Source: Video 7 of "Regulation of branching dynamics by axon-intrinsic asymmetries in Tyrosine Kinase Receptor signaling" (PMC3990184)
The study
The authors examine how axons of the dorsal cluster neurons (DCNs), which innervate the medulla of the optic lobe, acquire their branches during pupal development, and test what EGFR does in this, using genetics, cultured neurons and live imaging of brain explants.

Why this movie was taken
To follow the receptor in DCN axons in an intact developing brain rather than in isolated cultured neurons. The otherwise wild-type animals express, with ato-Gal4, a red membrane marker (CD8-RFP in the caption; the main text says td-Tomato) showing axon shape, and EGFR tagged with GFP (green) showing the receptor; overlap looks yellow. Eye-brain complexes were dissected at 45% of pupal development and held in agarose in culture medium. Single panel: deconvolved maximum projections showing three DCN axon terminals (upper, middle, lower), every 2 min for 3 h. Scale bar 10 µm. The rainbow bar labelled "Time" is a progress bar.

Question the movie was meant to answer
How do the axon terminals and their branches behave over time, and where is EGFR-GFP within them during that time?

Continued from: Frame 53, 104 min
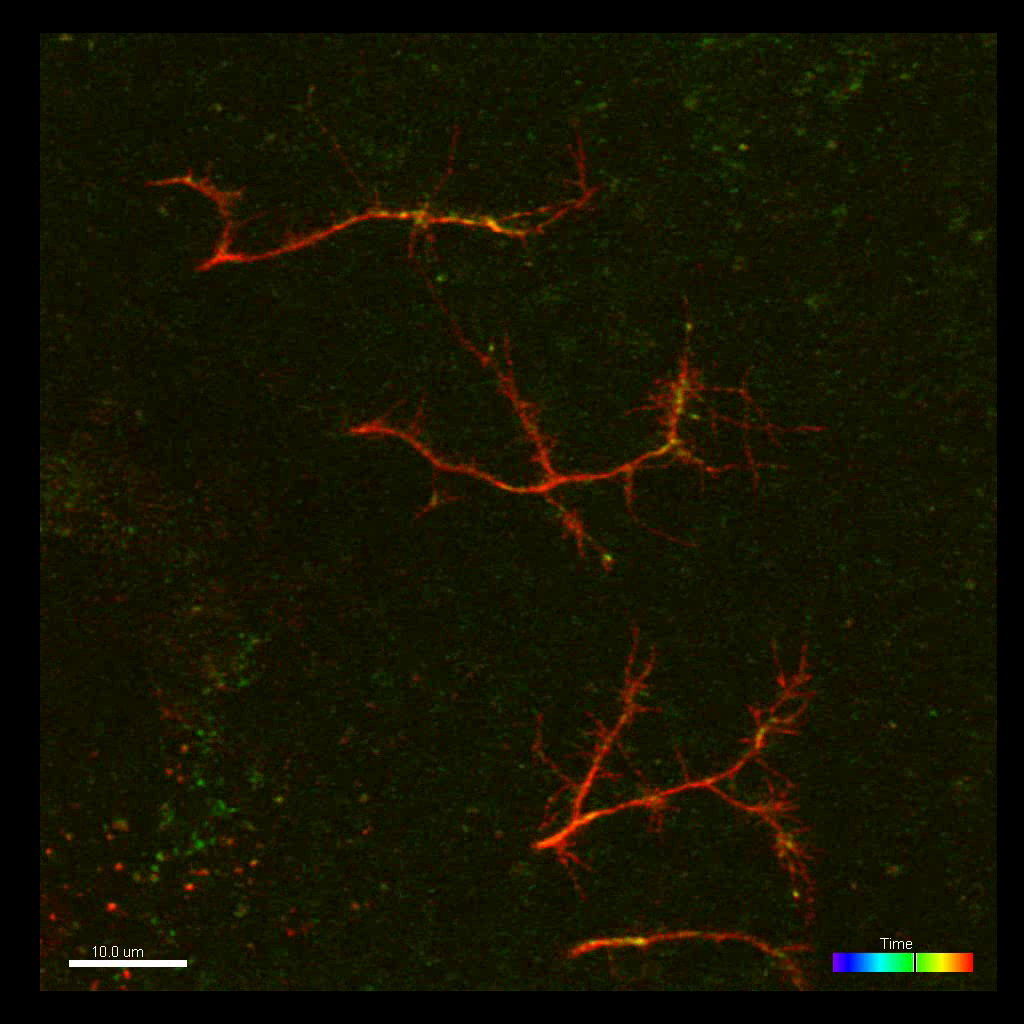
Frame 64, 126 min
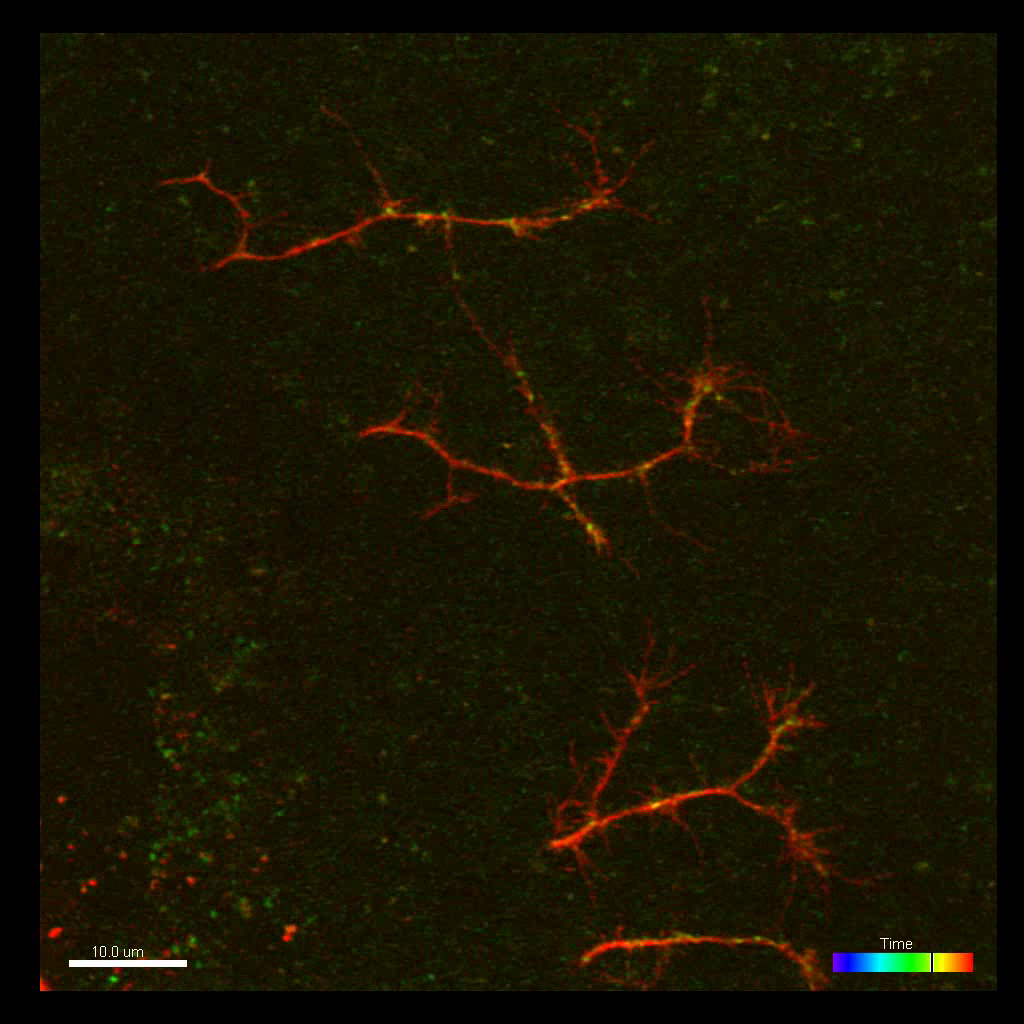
The terminals briefly re-establish a lost contact, then drop it. A gap of about 6 µm between the middle terminal's descending branch and the lower terminal's ascending branch narrows by 114 min, mainly as a filopodium from the lower side advances about 3 µm, and is spanned by a thin, curved strand from 116 to 120 min. By 122 min it has broken. Such a thin link was probably filopodial and never consolidated. The receptor-bearing tip had preceded this attempt, and EGFR-GFP then becomes prominent along the blunt middle stub, so receptor marks the branch through both extension and loss.

On the lower branch, a bright punctum stays about 11 µm from the base from 112 to 116 min, lies at about 7 µm at 118 and 120, and the only bright spot at 122 is about 2 µm from the base. If it is one object it moves inward in steps with pauses, which suits motor-driven transport, perhaps of an endosome.

The middle distal shaft reaches its strongest EGFR-GFP at about 106–112 min and fades by 116. The filopodial tuft above it was there beforehand and remains afterwards, while processes reaching out to about 10 µm from it at 104–110 min shorten again, so the flare predicts neither growth nor lasting branches. The upper terminal's 7–8 µm process is lost, its shaft receptor becomes patchier, and the upper bridge is barely detectable at 112–120 min before returning.

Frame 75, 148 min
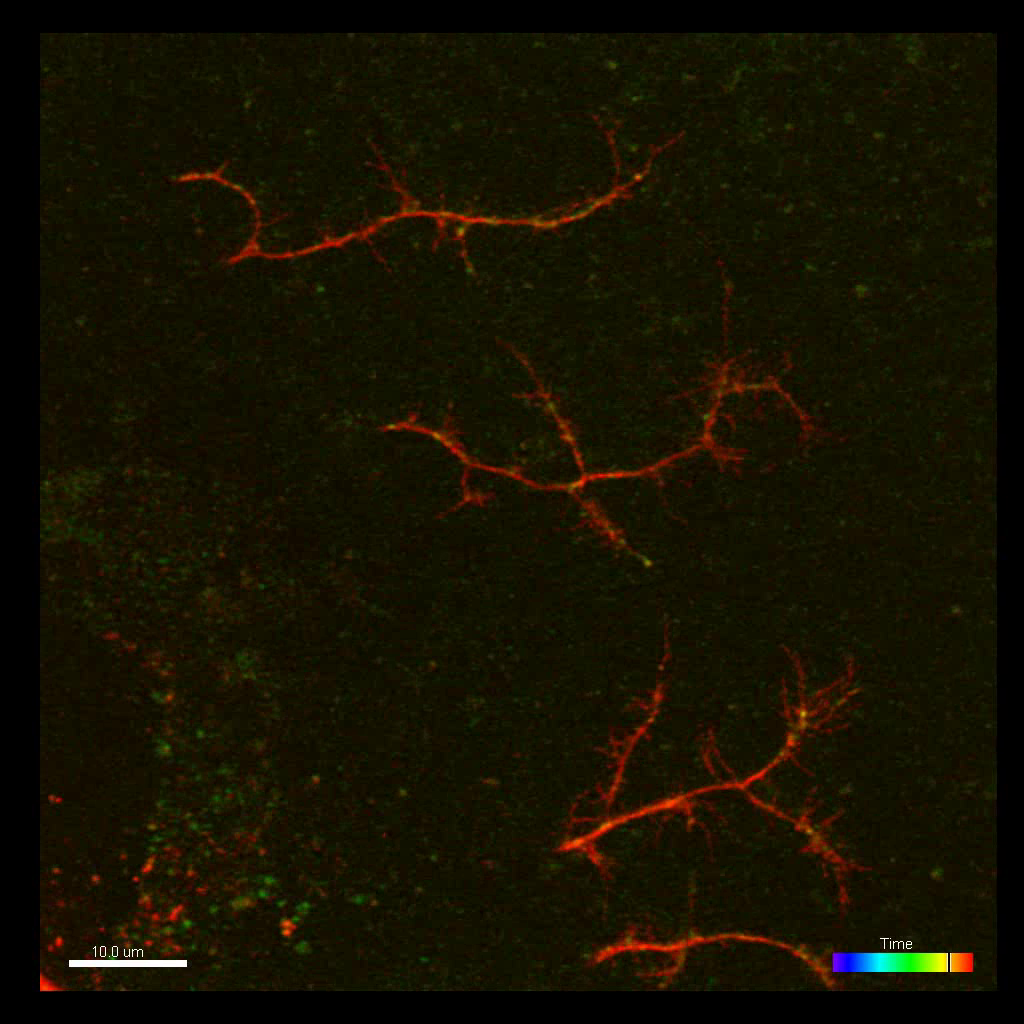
The terminals give up one of their longest-lived links while a process elsewhere proves durable. The bridge between the upper and middle terminals is clearest at 132–134 min, thins by 138–140, begins to part at 144 and leaves a gap of about 5–6 µm at 148. EGFR-GFP puncta sit on the upper stub, again showing that receptor can occupy a failing process.

On the middle terminal, the curved process running outward from the distal cluster loses the fine filopodia that crossed it and stands out as a single arch, perhaps stabilised by microtubule entry, without clear receptor enrichment. A thin process rising from the same cluster toward the upper terminal is also present for most of this interval and reaches about 11 µm at 146 min. It carries little EGFR-GFP, so length and persistence do not require visible receptor. The descending branch repeatedly extends and withdraws a thin tip. An EGFR-GFP spot lies at that tip at 136 and 148 min, yet the tip does not rejoin the lower terminal.

On the lower terminal, receptor brightens at the tuft's base from about 134 to 144 min as longer filopodia fan out. The timing fits receptor supply to a branching zone but gives no direction. A process sprouting near the fork reaches roughly 9 µm by 144 min, then shortens, without obvious receptor along it.

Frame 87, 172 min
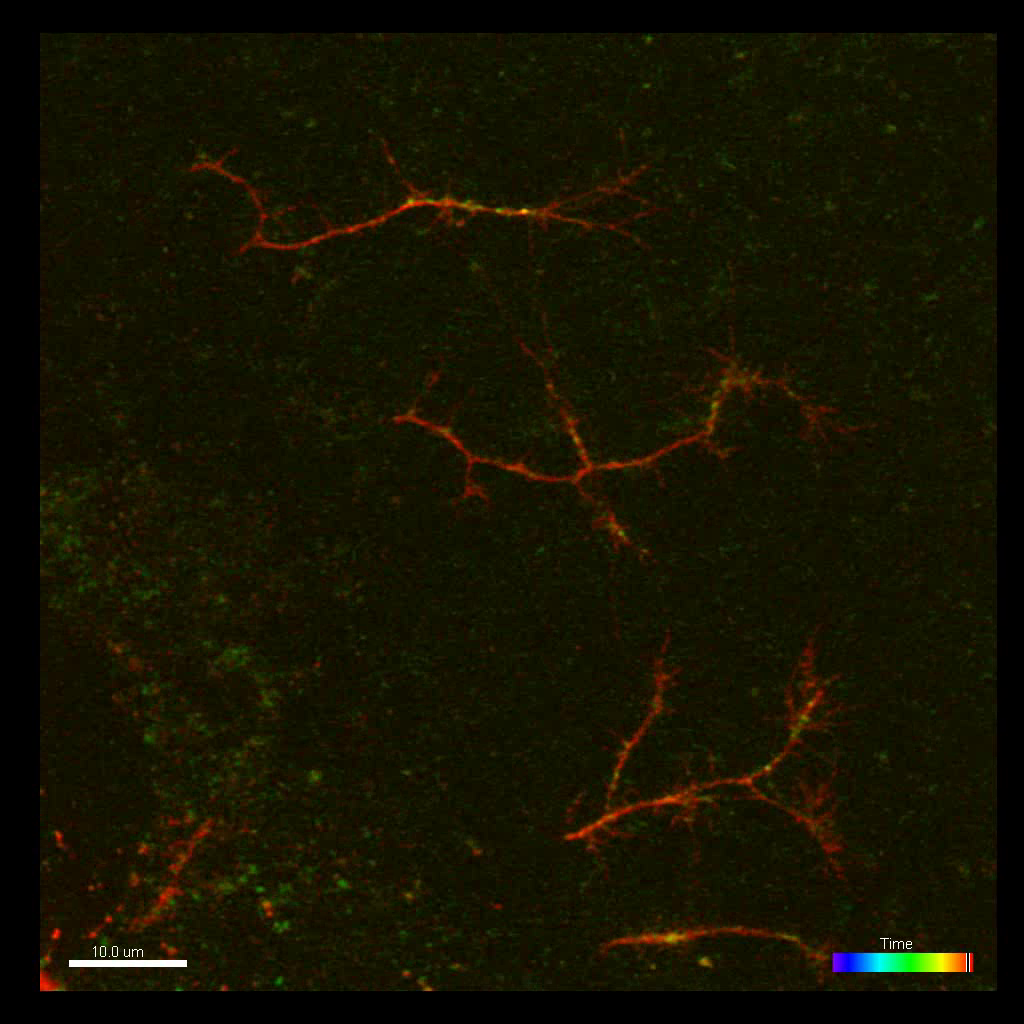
The terminals keep probing and discarding contacts while one durable process fills with receptor. The middle terminal's arch keeps its shape, and its membrane signal holds steady although labelling dims elsewhere, so it does look consolidated, with a bristly, changing outer end. EGFR-GFP along it roughly doubles from about 150–154 min and stays high, well after the arch had formed. Receptor here follows the branch, as expected if an established branch begins to receive axonal transport.

The middle descending branch sends fine, receptor-poor processes toward the lower terminal. At 154–156 min the facing tips come within about 2 µm; at 158–160 a process of about 10 µm runs past the lower branch's tip without an evident join, beside a shorter tip capped at 160 min by a bright spot. Tip receptor therefore does not predict which process reaches farthest. A faint, shorter strand persists at 172 min. At 162 min the middle terminal's upward branch also nearly re-spans the gap to the upper terminal, then falls back by 164.

On the upper terminal, the stub below the shaft disappears and the distal part resolves from about 160 min into two diverging fine branches, at a shaft region rich in EGFR-GFP. This could reflect local signalling or membrane delivery.

On the lower terminal, a bright spot lies 8–9 µm from the fork at 156 min, about 5 µm at 158–162, when two spots are present at 160, and at the fork by 164. This may be inward transport with a pause, though identity is uncertain.

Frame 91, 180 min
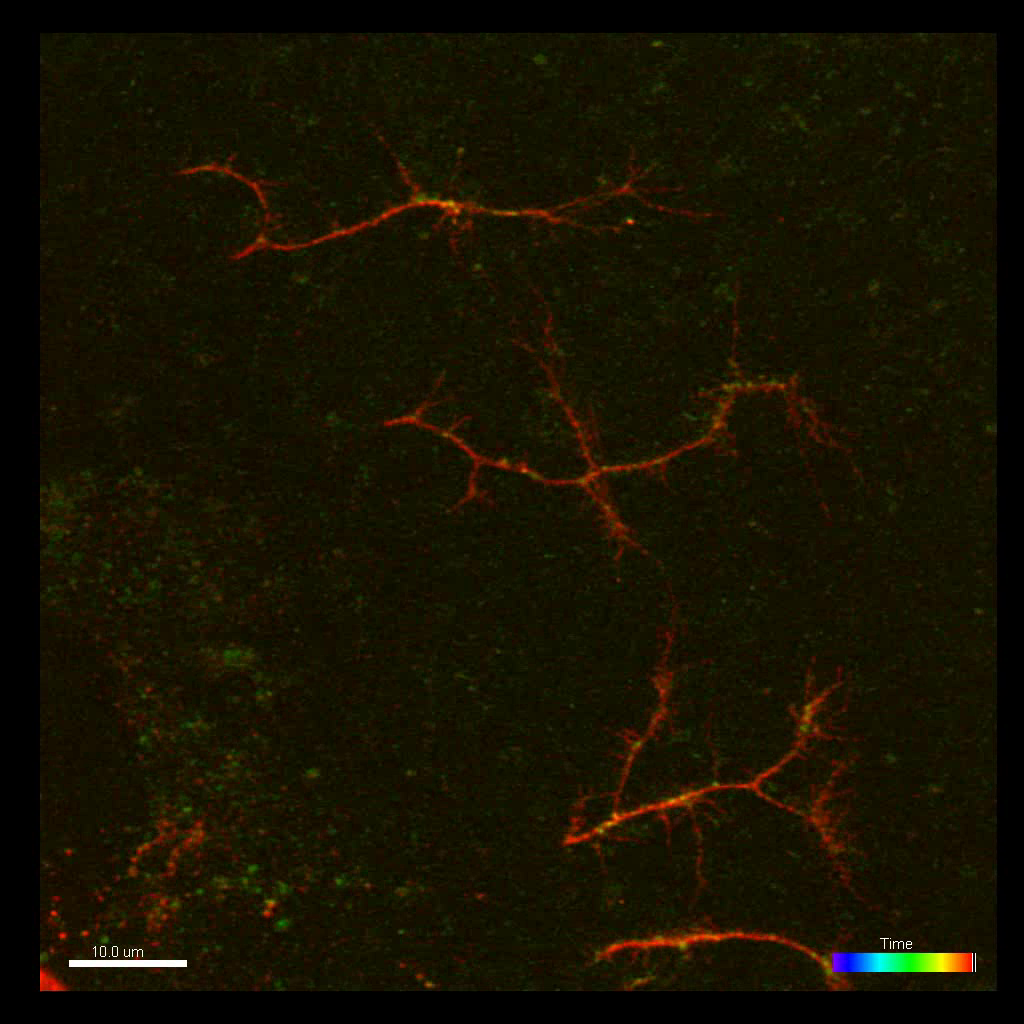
The terminals end the recording still remaking contacts around lasting main shafts. The faint strand seen at 172 min withdraws, and a different pair of fine tips, from the middle descending and lower ascending branches, meets instead. A gap of about 5–6 µm at 172–174 min narrows to 1–2 µm by 176, mostly because the lower branch's filopodium advances about 4 µm, and is spanned by 178. This suggests actin-driven probing, perhaps with attraction or adhesion, though projection cannot prove touch. The strand carries little detectable EGFR-GFP, and the receptor signal on the middle stub fades as it forms; its survival beyond 180 min is unknown. The middle terminal's upward branch is probing too, sending faint strands to within about 2–3 µm of the upper terminal's shaft.

EGFR-GFP marks the upper terminal's shaft as short processes sprout above and below it by 178–180 min, stays at the lower terminal's tuft base while filopodia turn over, and still lines the middle terminal's arch. Yet a bright spot also lies near the end of an upper distal branch at 174–180 min, while the neighbouring process lengthens without comparable enrichment. Across three hours, receptor location is dynamic and follows where membrane is thick at least as much as where filopodia are dense, so it does not by itself predict which process grows or lasts.

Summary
DCN terminals search with short-lived filopodia, probably actin-driven, around a few slower shafts, and EGFR-GFP is continually redistributed along them. Fine processes grew and collapsed within minutes throughout, as most filopodia do in Drosophila R7 growth cones at similar stages (PMC4728134). The middle and lower terminals were linked from about 20 to 60 min, briefly spanned at 116–120 min and again at 178–180 min. Upper–middle contacts involved different processes: one at 18–28 min, momentary ones at 46 and 62 min, and a faint strand from 72 to about 142 min, nearly re-formed at 162 min. The lower terminal's processes onto a fourth axon were lost by 54 min, with occasional fine strands later.

Some secondary branches were remodelled too. The upper terminal's thick ascending branch at 0–32 min is thin by 84 and a thin remnant of under 10 µm by 180 min. The middle terminal's outer descending branch shrinks from 32 to 126 min and is nearly gone by 180. By contrast, the middle terminal's distal arch lasted from at least 84 min to the end. EGFR-GFP built up along the upper shaft by 40–60 min, under the middle distal filopodia at about 106–112 min and in the arch after 150 min, but also moved into failing processes.

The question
The movie answers the question partly. It clearly shows dynamic branches: compare 0, 32, 84, 126 and 180 min, especially the lower link. It also shows that EGFR-GFP is uneven and changing, as on the upper shaft at 84 and the arch at 156 min. Across the arbor, receptor brightness rises with the amount of membrane; once that is allowed for, its tie to filopodia-rich zones is barely detectable. Enrichment does not predict outcome: many growing tips lack detectable receptor, the middle descending stub at 126 min is receptor-rich just after losing its link, and the arch gained receptor only after it had formed. Weak signal, speckle, dimming and 2-min sampling limit spot tracking. Control axons in the same study's 40-hour movie also turn over thin processes around lasting shafts. Expressed EGFR-GFP reports neither receptor activity nor necessarily endogenous distribution, and nothing was perturbed here, so cause remains open.

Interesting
1. The middle and lower terminals repeatedly reach toward each other across the same gap, and in the approaches at 114 and 176 min the lower side supplied most of the advance. This could reflect attraction, adhesion or simply proximity. DCNs express Notch and Delta earlier in pupal life and inhibit one another's axon choices (PMC3589824), so such contacts might carry signals, which is a guess. Recurrence is clear; contact is uncertain. Membrane-contact reporters such as split GFP, three-dimensional imaging and ablation of one partner would test it.

2. EGFR-GFP spots seem to move from branch toward fork at 116–122 and 156–164 min, in steps of 4–5 µm within 2 min separated by pauses. This might be retrograde endosomal traffic; confidence is low because identity between frames is assumed. Seconds-scale imaging with Rab5/Rab7 markers and dynein or endocytosis block would test it.

3. As the upper ascending branch regresses, the outward branch beyond its origin thickens, gains receptor relative to the proximal axon, and acquires a new fork about 17 µm out by 84 min while its older fork stays near 9–10 µm. Resources may shift between branches. The shape change is fairly certain, the link a guess, and dimming may exaggerate later loss. Microtubule imaging and severing one branch while following its sibling would test it.

